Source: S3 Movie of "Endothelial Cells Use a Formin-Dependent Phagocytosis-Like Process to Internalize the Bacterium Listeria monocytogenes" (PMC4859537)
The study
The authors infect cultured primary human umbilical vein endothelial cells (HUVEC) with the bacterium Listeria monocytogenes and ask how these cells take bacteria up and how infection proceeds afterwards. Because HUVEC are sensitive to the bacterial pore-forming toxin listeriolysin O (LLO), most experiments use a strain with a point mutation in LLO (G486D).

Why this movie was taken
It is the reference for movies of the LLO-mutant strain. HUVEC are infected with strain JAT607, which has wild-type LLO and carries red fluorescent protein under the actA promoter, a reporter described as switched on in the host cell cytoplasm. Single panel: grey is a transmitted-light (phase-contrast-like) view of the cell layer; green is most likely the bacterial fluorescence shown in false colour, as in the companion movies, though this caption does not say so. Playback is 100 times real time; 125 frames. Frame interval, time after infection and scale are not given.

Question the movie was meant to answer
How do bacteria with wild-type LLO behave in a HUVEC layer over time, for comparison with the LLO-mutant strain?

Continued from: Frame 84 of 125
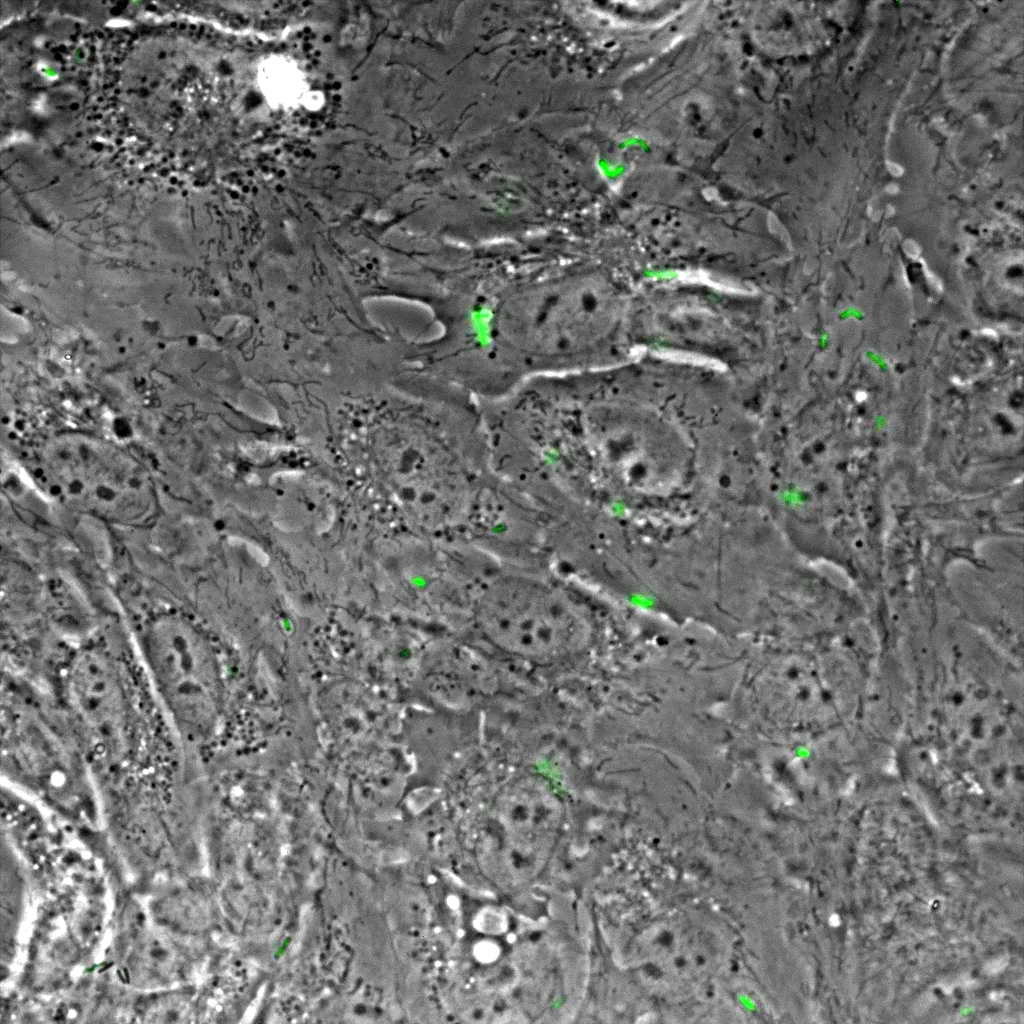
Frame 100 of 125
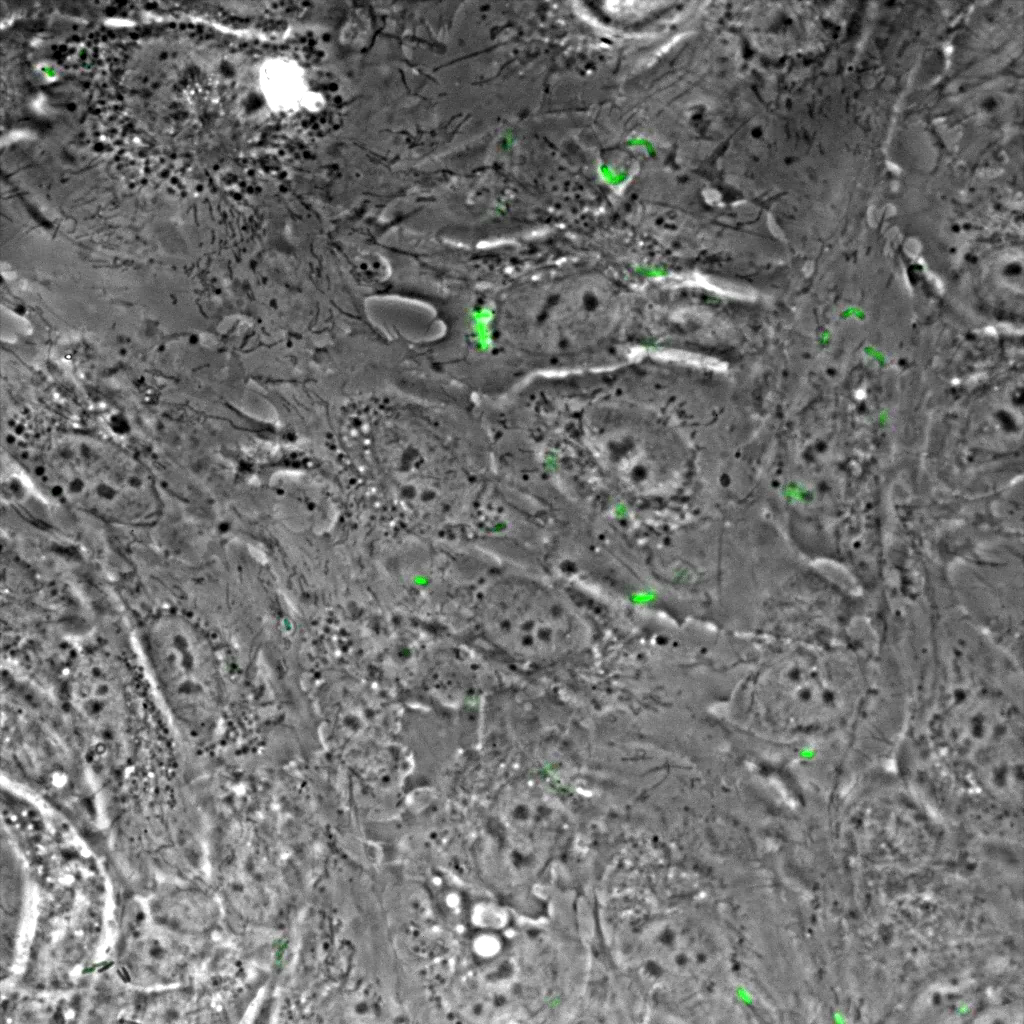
In the lower cell, a faint bacterium turns in the thin cytoplasm and comes back. It reappears beyond the point where the outgoing one faded, then moves toward the anchored rod beside the margin, covering about six body lengths at roughly half a body length per frame. Curved bright and dark streaks trail it in the middle of this run, so an out-of-focus actin tail is probably driving it. It is most likely the same traveller making another U-turn, which supports focus loss over lysis, although tracking is briefly interrupted.

In the upper cell, ActA-driven actin assembly is probably still pushing the two bacteria, but they now range several body lengths from the nucleus. They separate into the thread-like mitochondria beyond it, fade, then reappear near it, converge and part again; blurring makes their identities uncertain.

The diffuse group above a lower nucleus dims and breaks into weaker patches. Reporter signal has fallen to roughly a third of its starting level across the whole field, so much of this is probably photobleaching. A rounded, granule-containing compartment becomes plumper and brighter-rimmed beside a pale vacuole-like one, perhaps a local stress response or ordinary membrane uptake. Most bacteria stay anchored, replication is not evident, and the endothelial cells remain spread.

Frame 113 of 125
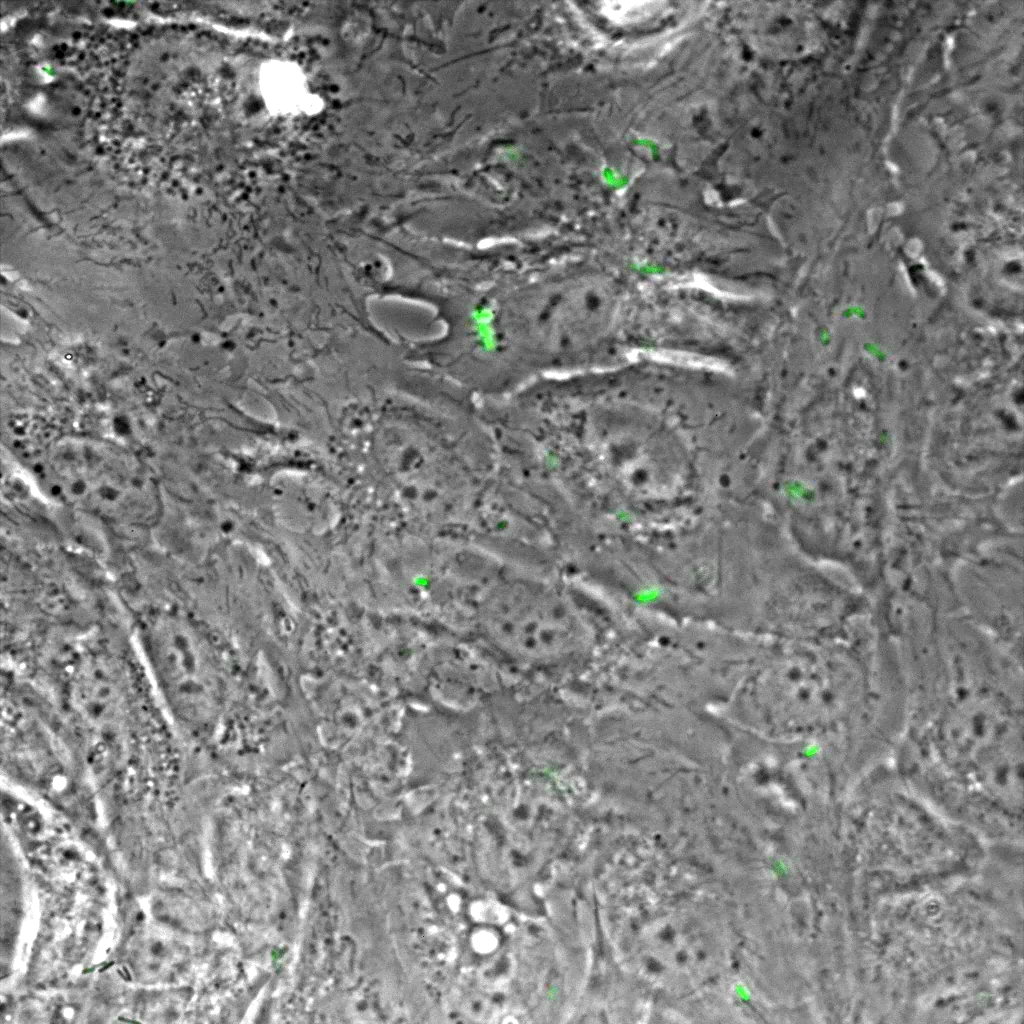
A newly arriving bacterium gives the clearest motility, and it loses speed sharply as it drives through the lower cytoplasm. It comes in from the edge of the field at more than a body length per frame as a sharp rod, drops abruptly to half a body length per frame, then settles to about a quarter and blurs. A short, curved dark streak is traceable behind it around the slowdown, probably its actin tail. The slowing could mean weaker ActA-driven assembly or more drag in granule-rich cytoplasm, with some of the blur from movement in depth.

The faint bacterium beside the anchored rod at the lower cell's margin loops out by nearly two body lengths and back, without entering the neighbour. In the upper cell, reporter signal still swings near the nucleus, accompanied by a bright, rod-like or comet-like body whose place and shape change from frame to frame. That is probably the second bacterium out of focus, so both seem to be still there.

An endothelial margin near the diffuse group briefly brightens and folds, probably a membrane ruffle, then settles. The clumps remain anchored and replication is not evident. No cell fully in view rounds up, but a phase-bright body cut off by the field's edge enlarges and brightens; it may be a thickening cell, although the view is also losing focus.

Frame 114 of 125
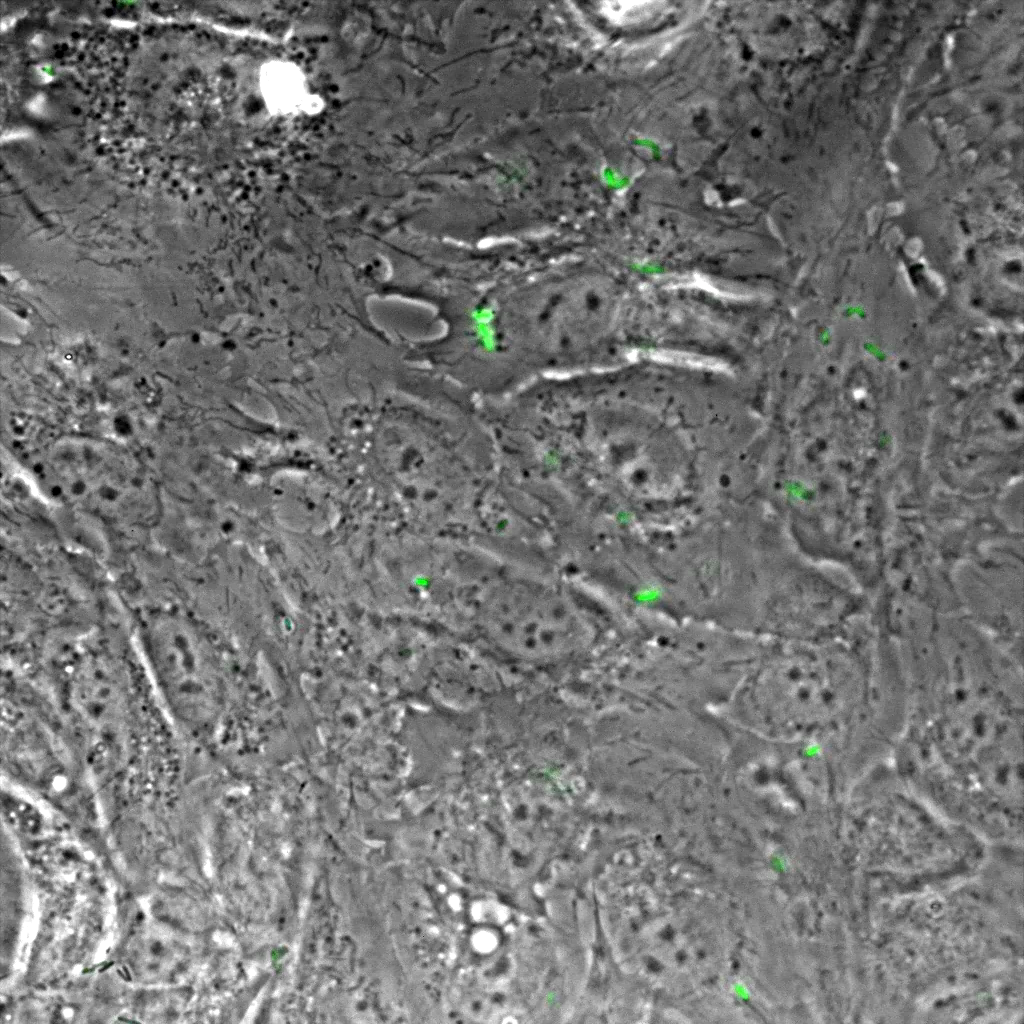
The newly arrived bacterium in the lower cytoplasm keeps creeping, moving about a quarter of a body length in this step. That matches its pace over the previous few frames, so its slowing has levelled off rather than ended in a stall. Its signal stays about as visible as before, so upward travel out of focus explains the slow pace less well than weaker ActA-driven actin assembly or greater drag among the granules. One step cannot separate those two, and no tail is clear.

In the upper cell, the clearer reporter signal shifts by about a body length toward the nucleus and becomes much fainter and more diffuse, so that bacterium has probably moved in depth, as in earlier fades. The bright rod-like body beside it also changes: only a small bright point and a short streak remain. The faint bacterium beside the anchored rod at the lower cell's margin also dims and shifts by less than a body length, still without entering the neighbour.

The clumps and most rods hold their places, and the endothelial nuclei and margins persist without new signs of toxin injury.

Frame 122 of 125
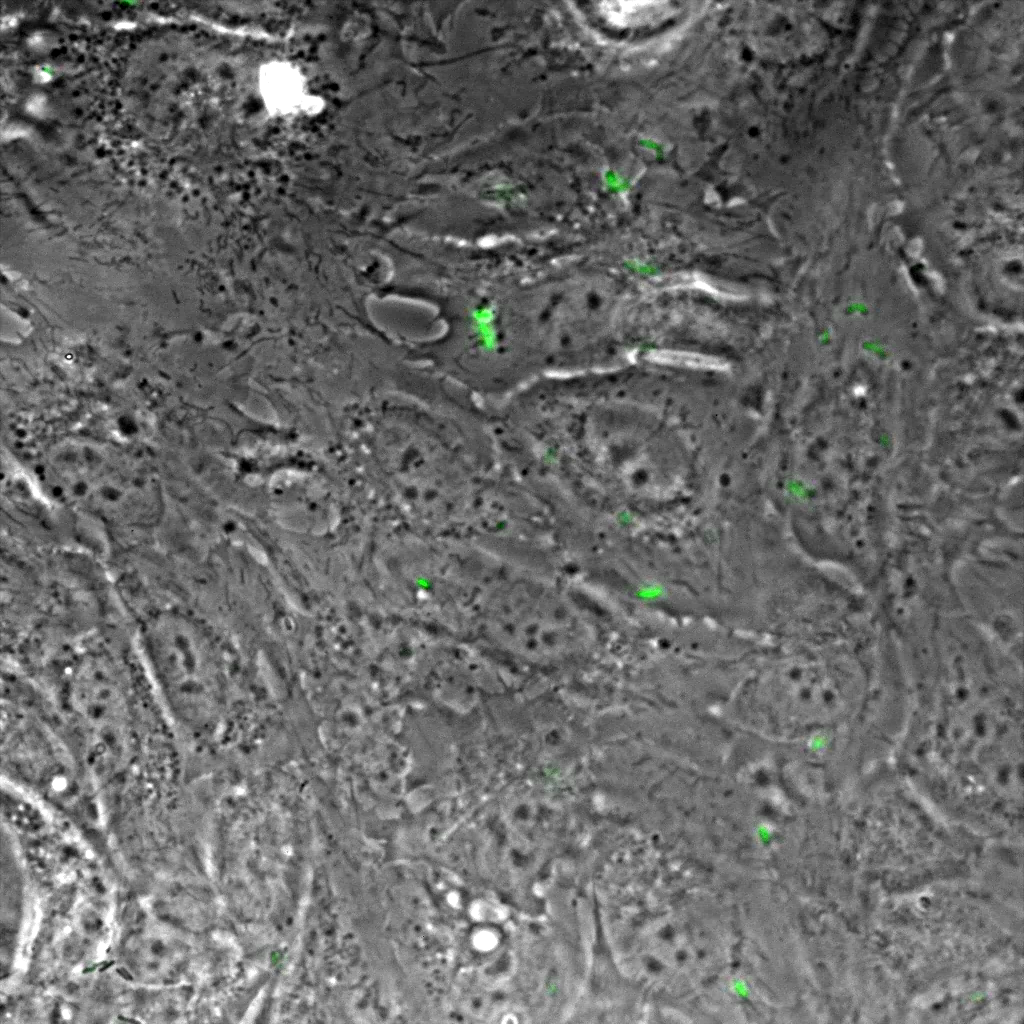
The bacterium in the lower cytoplasm keeps moving toward the vacuole-like compartments, covering nearly two body lengths in eight frames. Its pace stays close to a quarter of a body length per frame, about a fifth of its arrival speed, so actin assembly is probably weaker or drag higher. Its signal becomes brighter and sharper while the pace hardly changes, so it was partly out of focus at frame 114 and depth alone did not make it look slow.

In the upper cell, reporter signal returns, confirming focus loss there. It moves toward the nearby margin, then swings back over the nucleus as a compact rod and then a diffuse patch with fringes. Bright bodies with short streaks flash beside it at several places, probably a second bacterium or tails passing through other focal levels. This fits ActA-driven looping through depth, though no tail is traceable. Neither visibly enters a neighbour.

The faint bacterium near the anchored rod seems to shift away from the margin, but its signal is barely above background. The clumps and most rods stay anchored, and the endothelial layer remains spread, with no new rounding among cells fully in view.

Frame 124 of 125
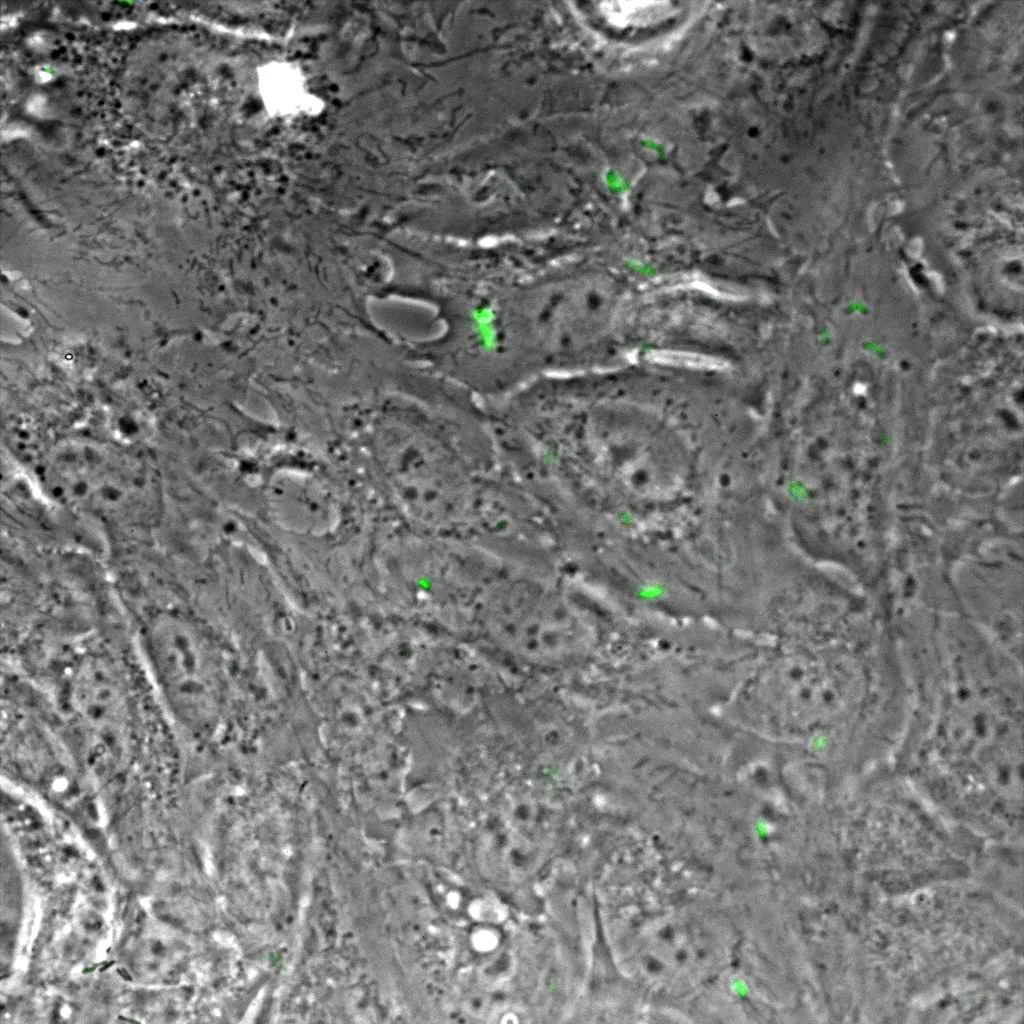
The bacteria above the upper cell's nucleus have again moved in depth. The diffuse reporter signal contracts and then almost disappears, while a bright, bent, two-limbed streak now lies at that place with a trace of reporter along one limb. Bright streaks there have repeatedly moved and changed shape with the bacteria, so this is more likely one or two bacteria, perhaps with their tails, seen out of focus than a fixed host structure. Focus loss remains likelier than lysis, although this last fade has no return yet.

In the lower cytoplasm, the late arrival creeps about a quarter of a body length over these two frames toward the vacuole-like compartments. That is about half its recent pace, so weak ActA-driven actin assembly or high drag remains likely, but host transport could also move it this slowly. A faint, ring-like pattern in the thin cytoplasm near the anchored rod is probably the faint bacterium followed there earlier, well out of focus.

Other rods and clumps hold their places. No bacterium has visibly entered a neighbour and replication remains unproven, while the endothelial cells stay spread without new visible toxin injury.

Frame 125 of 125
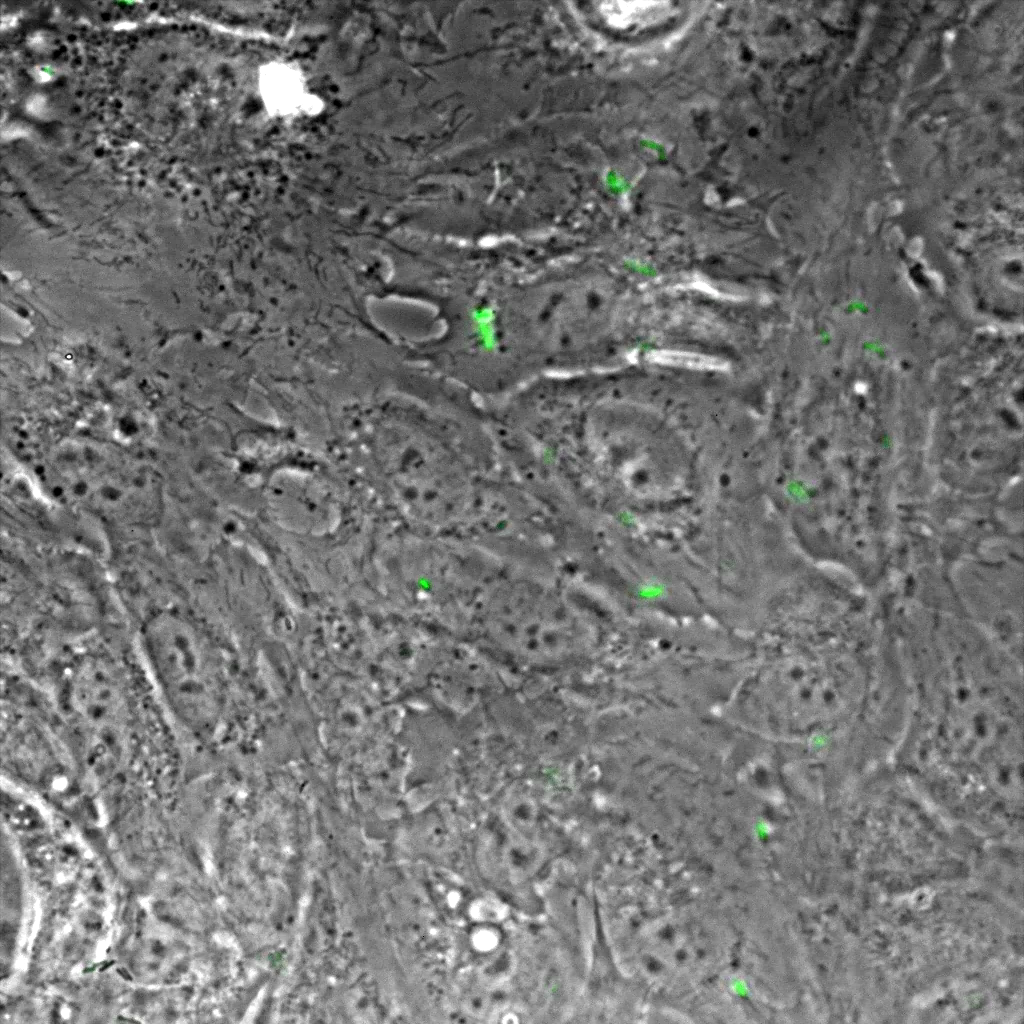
The infection ends without a visible new advance: clumps and most rods hold their places in this step, and the late arrival near the vacuole-like compartments shows no clear movement. Its creeping is either very slow or intermittent, so weak ActA-driven actin assembly, high drag and host transport all remain possible.

A very faint reporter signal lies in the lower cell's thin cytoplasm, beyond the anchored rod, probably the out-of-focus bacterium suspected in the last frame. Above the upper cell's nucleus the bright streak has changed from a bent line to a Y, again with a trace of reporter beside it. A fixed host structure would not rearrange in one frame, so the bacteria are probably still there and moving. The view as a whole is softer than earlier in the movie and reporter signal is down to under a quarter of its starting level, so faint signals now mean less.

Overall, a few bacteria looped fast among a population that mostly stayed put or crept by one to three body lengths. Dark streaks that formed behind the fast ones and faded within several frames strongly suggest actin tails. No clear entry into neighbours or replication was seen, and the cells fully in view stayed spread despite wild-type LLO.

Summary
In other work, Listeria uses LLO to escape its vacuole into the host cytosol, where ActA recruits Arp2/3 and actin tails drive motility. The actA reporter is already on in several endothelial cells at frame 1, so uptake and probable escape came earlier. The frame interval is unknown, so times are frame numbers.

Most bacteria never travel far, though many creep one to three body lengths over the movie. A few move persistently. One loops through and around a perinuclear region at a little over half a body length per frame (frames 1–33). Probably the same bacterium drives out again (42–51), runs along the margin and turns back (55–65), then crosses the thin cytoplasm and returns (70–100). Two others loop near a nucleus in the upper cell, repeatedly leaving focus (to frame 125). A late bacterium enters fast at frame 100, slows abruptly by 106, then creeps at about a quarter of a body length per frame until it almost stops.

Some clumps loosen and bend by frames 35–62, and by 100 their members lie further apart, which fits slow division without proving it. One separating pair was already two bacteria at frame 1. The endothelial cells remodel their margins but stay spread.

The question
The movie answers the question partly. Bacteria with wild-type LLO form a mixed population: most stay nearly fixed or creep, while a few travel along curved paths and turn back inside the host. Dark streaks form only after a bacterium passes and fade within several frames (44–52, 57–65), which strongly supports actin tails, although actin is unlabelled. The cells fully in view show no rounding or loss through frame 125, despite some damage already present at frame 1. A phase-bright body cut off by the field's edge enlarges late and could be an exception.

Growth, vacuole escape and entry into neighbours are not established. Margins are hard to resolve in overlapping cells, bacteria leave focus, the view softens after about frame 96, and reporter signal falls to under a quarter of its start, probably mainly by bleaching. The companion LLO-mutant movie shows many more bacteria with similar dark tails, but bacterial load differs and timing is unknown, so the contrast cannot be attributed to LLO.

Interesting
1. *Motile bacteria turn back inside the cell (frames 1–33, 57–65, 84–98).* They loop in open cytoplasm as well as near a margin, so looping needs no barrier; cortex or junctions may still deflect them. I am confident of the turns, not of their cause. Label membranes and actin, track many encounters, and perturb junctions.

2. *Speed can drop abruptly (frames 104–106).* The late arrival falls from over one body length per frame to half in about two frames, then to a quarter, while still sharp at first. Granule drag, a host barrier or weaker actin assembly could cause this. I am confident of the drop. Image actin and organelles around such events.

3. *Neighbouring bacteria differ in motility.* Some creep while others travel. Uneven ActA polarity, residual vacuole membrane or local crowding could cause this. In other work, speed rises with the amount of ActA on the bacterium (PMC2699634). I am confident of the difference, not its cause. Image ActA, actin and a vacuole marker together in depth.

